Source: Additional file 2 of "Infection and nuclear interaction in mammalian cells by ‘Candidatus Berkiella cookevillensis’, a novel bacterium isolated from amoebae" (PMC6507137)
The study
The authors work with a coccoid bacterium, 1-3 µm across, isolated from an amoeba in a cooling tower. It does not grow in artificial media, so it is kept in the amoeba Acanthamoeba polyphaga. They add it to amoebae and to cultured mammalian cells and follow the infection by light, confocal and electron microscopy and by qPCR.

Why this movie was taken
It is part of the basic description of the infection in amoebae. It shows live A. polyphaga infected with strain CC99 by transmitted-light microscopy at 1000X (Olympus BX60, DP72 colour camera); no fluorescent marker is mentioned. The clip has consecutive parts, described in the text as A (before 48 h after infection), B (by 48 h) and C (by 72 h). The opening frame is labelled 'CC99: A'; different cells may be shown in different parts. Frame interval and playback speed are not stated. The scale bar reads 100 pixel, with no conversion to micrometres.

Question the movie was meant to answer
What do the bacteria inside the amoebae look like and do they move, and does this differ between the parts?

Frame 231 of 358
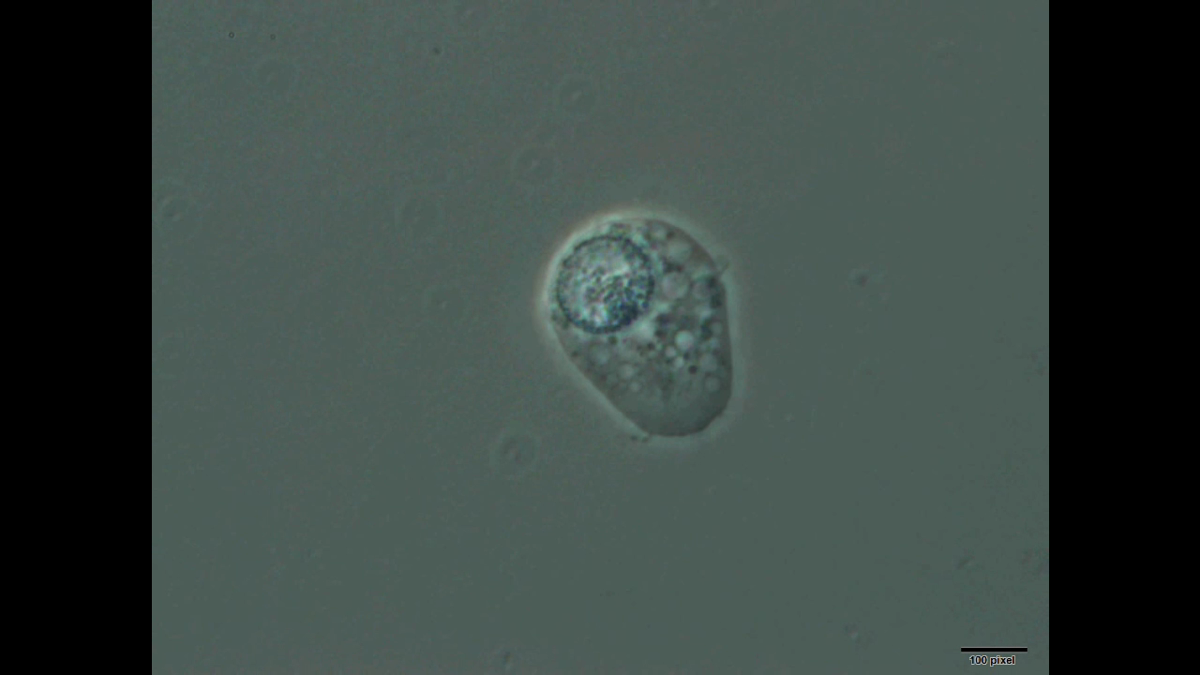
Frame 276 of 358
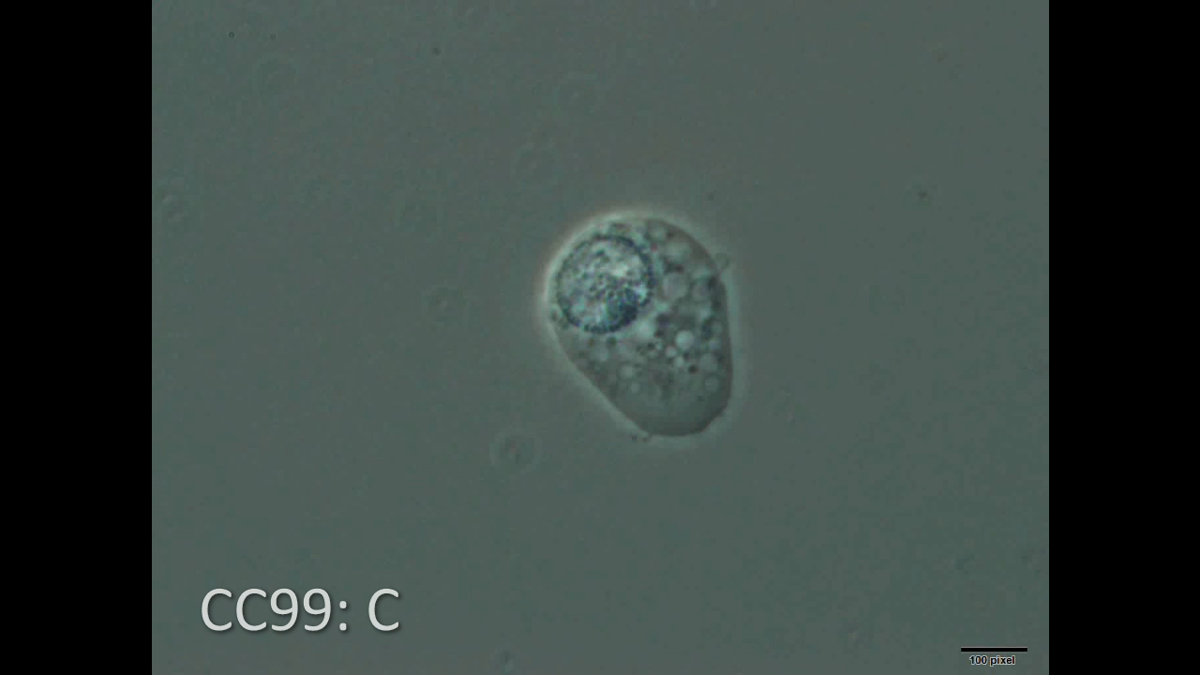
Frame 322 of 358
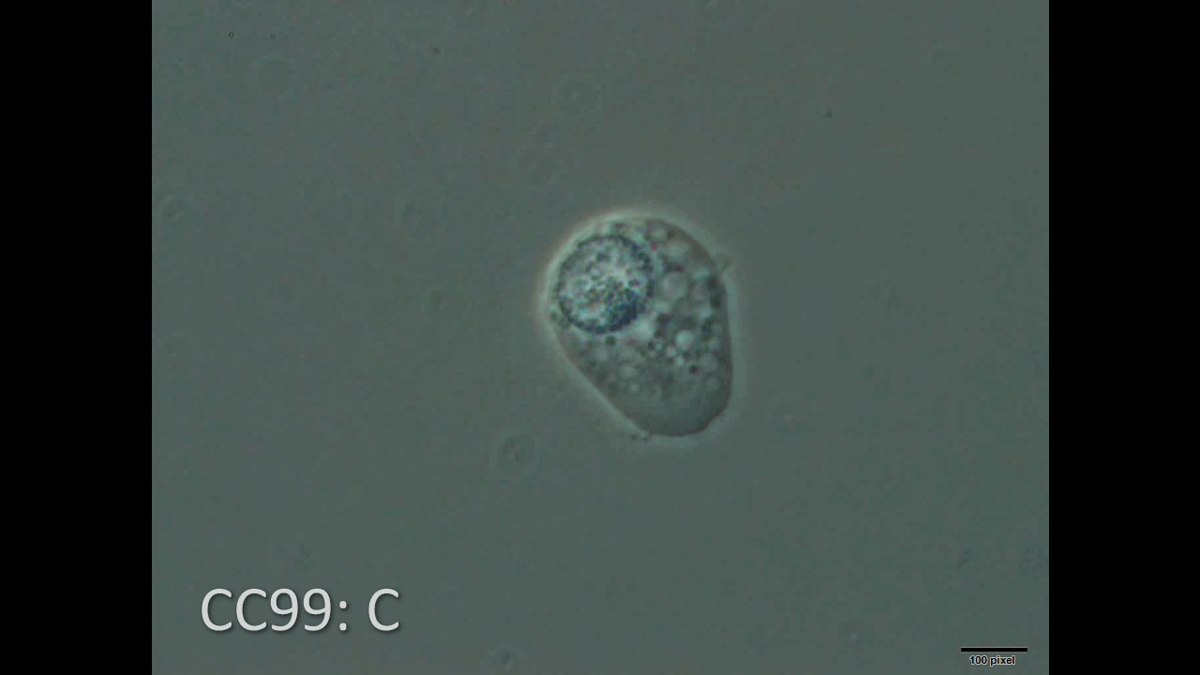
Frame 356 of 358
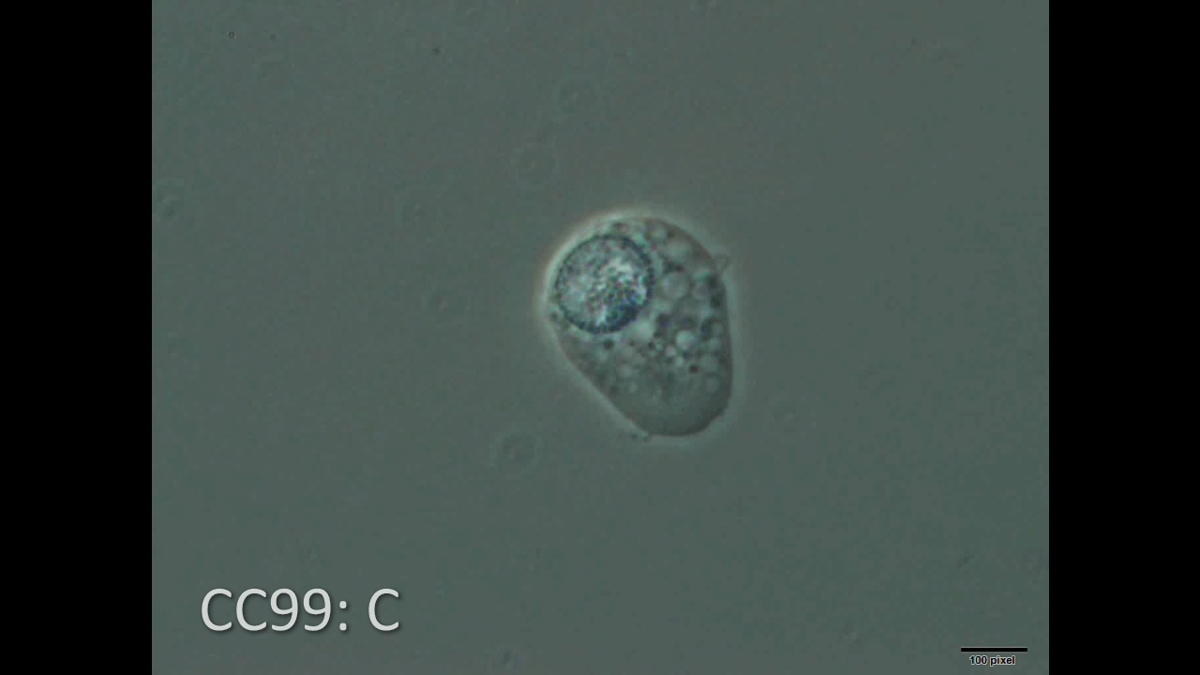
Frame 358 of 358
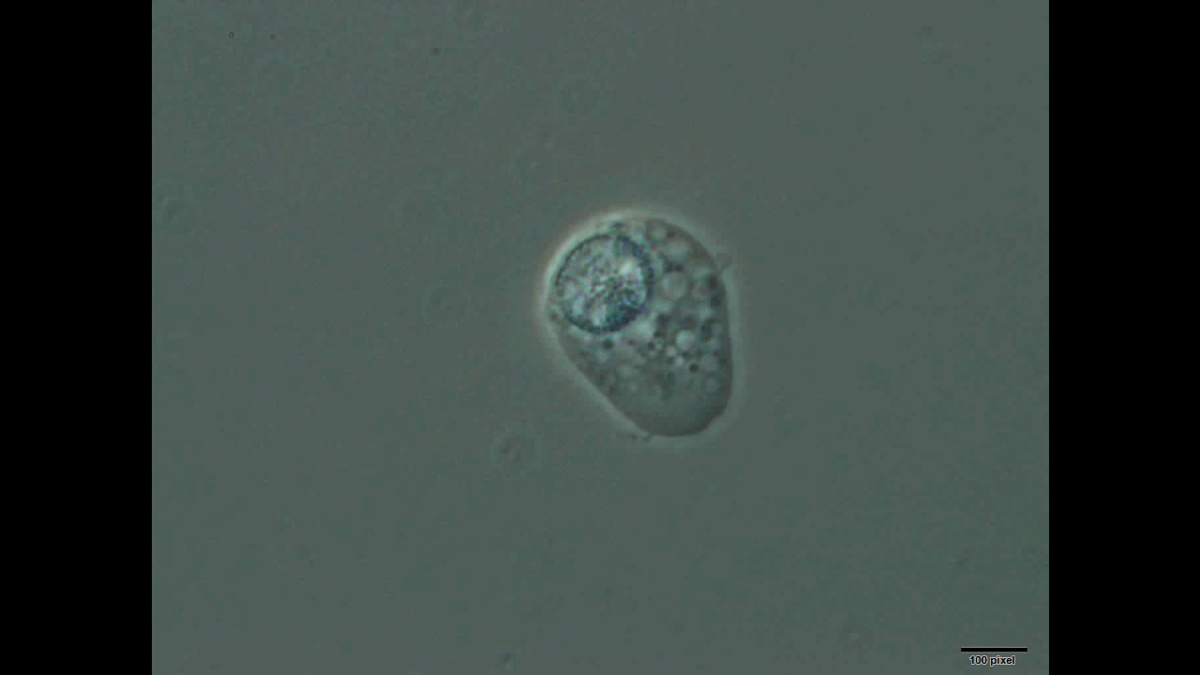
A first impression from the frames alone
A stationary group of granules persists inside a compartment of rapidly moving ones. Seen: the wedge keeps its darkness and most of its granule pattern to the end, while clearings open and close right beside it. The moving granules do not erode it. Inference: a jammed pile should exchange members with its fluid neighbours at its surface, so long persistence suggests adhesion to the membrane, a shared matrix or host remnant, or a subpopulation that is not yet motile. Two bacterial states in one host compartment would be notable. The background does not describe such a mixture.

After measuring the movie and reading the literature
Still clump of bacteria-like granules beside swimming ones
In the one amoeba filmed late in infection, about a tenth of a compartment full of fast-moving bacteria is a patch of grains that stays nearly still for the whole clip; whether the grains are bacteria was not tested.

What is not tested comes first. The movie has no bacterial label, no focal series and one late cell, so what the still wedge is, and why it is still, cannot be settled.

What is seen, in 1 of 1 part C cells, is a wedge covering about 11% of a compartment of moving granules that keeps its fine pattern for the whole clip. The clip is compressed in 12-frame cycles, so I compared refreshed frames only. Texture correlation was 0.84-0.89 in the wedge, 0.26-0.37 in the mobile area and 0.92-0.97 in host cytoplasm. A wedge drawn on early frames and scored on later ones gave 0.85; the same shape well away from it gave 0.11-0.49. Its area did not shrink, although its outline changed. It is not perfectly still or sharply bounded: mobility rises over about 15 pixels at its border, and it fluctuates twice as much as cytoplasm.

Other cells: still and moving material share a compartment in 2 of 3 cells, B and C. The low-variance share is 95%, 64% and 13% in A, B and C, but median persistence does not follow that order (0.84, 0.89, 0.54). With one cell per stage, this is compatible with packed bacteria being released gradually, and does not show it.

I favour bacteria that are packed, held or not yet swimming (about 60%). Wedge grain is close to that of the A and B compartments. However, 11 of 221 host patches in the same cell are equally fine, and the finest nearby one is practically equal. Host nuclear remnant or cytoplasm in projection therefore stays at about 35%. The first reader's step from persistence to adhesion, matrix or a subpopulation is not required: crowding would do, and the real duration is unknown.

The paper describes nonmotile, jiggling and circling stages for this movie and does not mention a still subgroup in that passage. Figs 1-4 and Additional file 1 show fixed cells or growth, not motility. The strain carries flagellar genes. In Legionella, flagellin-positive and flagellin-negative bacteria in infected amoebae are established; a vacuole-periphery subpopulation is known to me only by citation and title.

What is left as new is one still wedge beside swimmers in one cell: if bacterial, a new case of known heterogeneity inside host cells. The other movies cannot test it (one opened).

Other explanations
1. Host material in projection (nuclear remnant or granular cytoplasm above or below the vacuole), about 35%, raised after the extra test. For: cell-body side; darkness 77-79 against 89 in cytoplasm; nearly cytoplasm-like stability; excess fluctuation could be swimmers passing over it; some host patches are equally fine; the compartment is nucleus-associated. Against: finer than most host patches; graded edge. Needs a label and focal series; cannot be run.
2. Adhesion or matrix. The paper suggests extracellular polysaccharide from the lucent space, but the TEMs opened show spaced bacteria, no adherent pile. Untested here.
3. Two regulated states (flagellated and not). Untested here.
4. Simple crowding without any special state. Compatible with the graded edge and with part B; not separable from 2 and 3.
5. Compression freezing the patch, under 3%: it persists over refreshed frames while neighbouring pixels change.
6. Defocus hiding movement, 2-5%: fine texture repeats.

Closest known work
Nearest for this organism: PMC6507137 (source, opened): same movie, motility rising by stage. Left as new: a still wedge beside moving granules in the one part C cell.
Nearest for mechanism: PMC6861284 (opened): Legionella in Acanthamoeba forms growing flagellin-negative and nongrowing flagellin-positive bacteria, in different amoebae and within the same host cell for growth rates, nongrowers in individual vacuoles. Differs: gene reporters in another species, not movement within one vacuole.
PMC11237717 (opened): cites a motile Legionella subpopulation that preferentially leaves the vacuole; the cited paper, PMC8419707, could not be opened, and its title places a transmissive subpopulation at the vacuole periphery.
PMC9803151 (opened): strain CC99 has flagellar genes and a single polar flagellum; no imaging of mixtures in the passages read.
PMC8149705 (opened): matrix-held E. coli communities in macrophages; no coexisting swimmers in the passages read.
PMC3812023 (opened): amoeba-grown Legionella cluster after release, not inside.

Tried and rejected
Compression artefact: rejected on refreshed frames. Circular selection: rejected with held-out mask and rotated controls. Looping: rejected. Net shrinkage: none detected, real duration unknown. Fixed rim bacteria elsewhere: weak (r 0.13-0.21 away from the wedge, 0.50 near it). Grain size as proof of bacteria: failed, since 11 of 221 host patches are as fine; my earlier single-box cytoplasm comparison was too favourable. Still-area ordering A > B > C: holds by area above a cutoff but not by median persistence. Searches found no direct report of still and swimming bacteria in one amoeba vacuole; limited to open titles and abstracts.

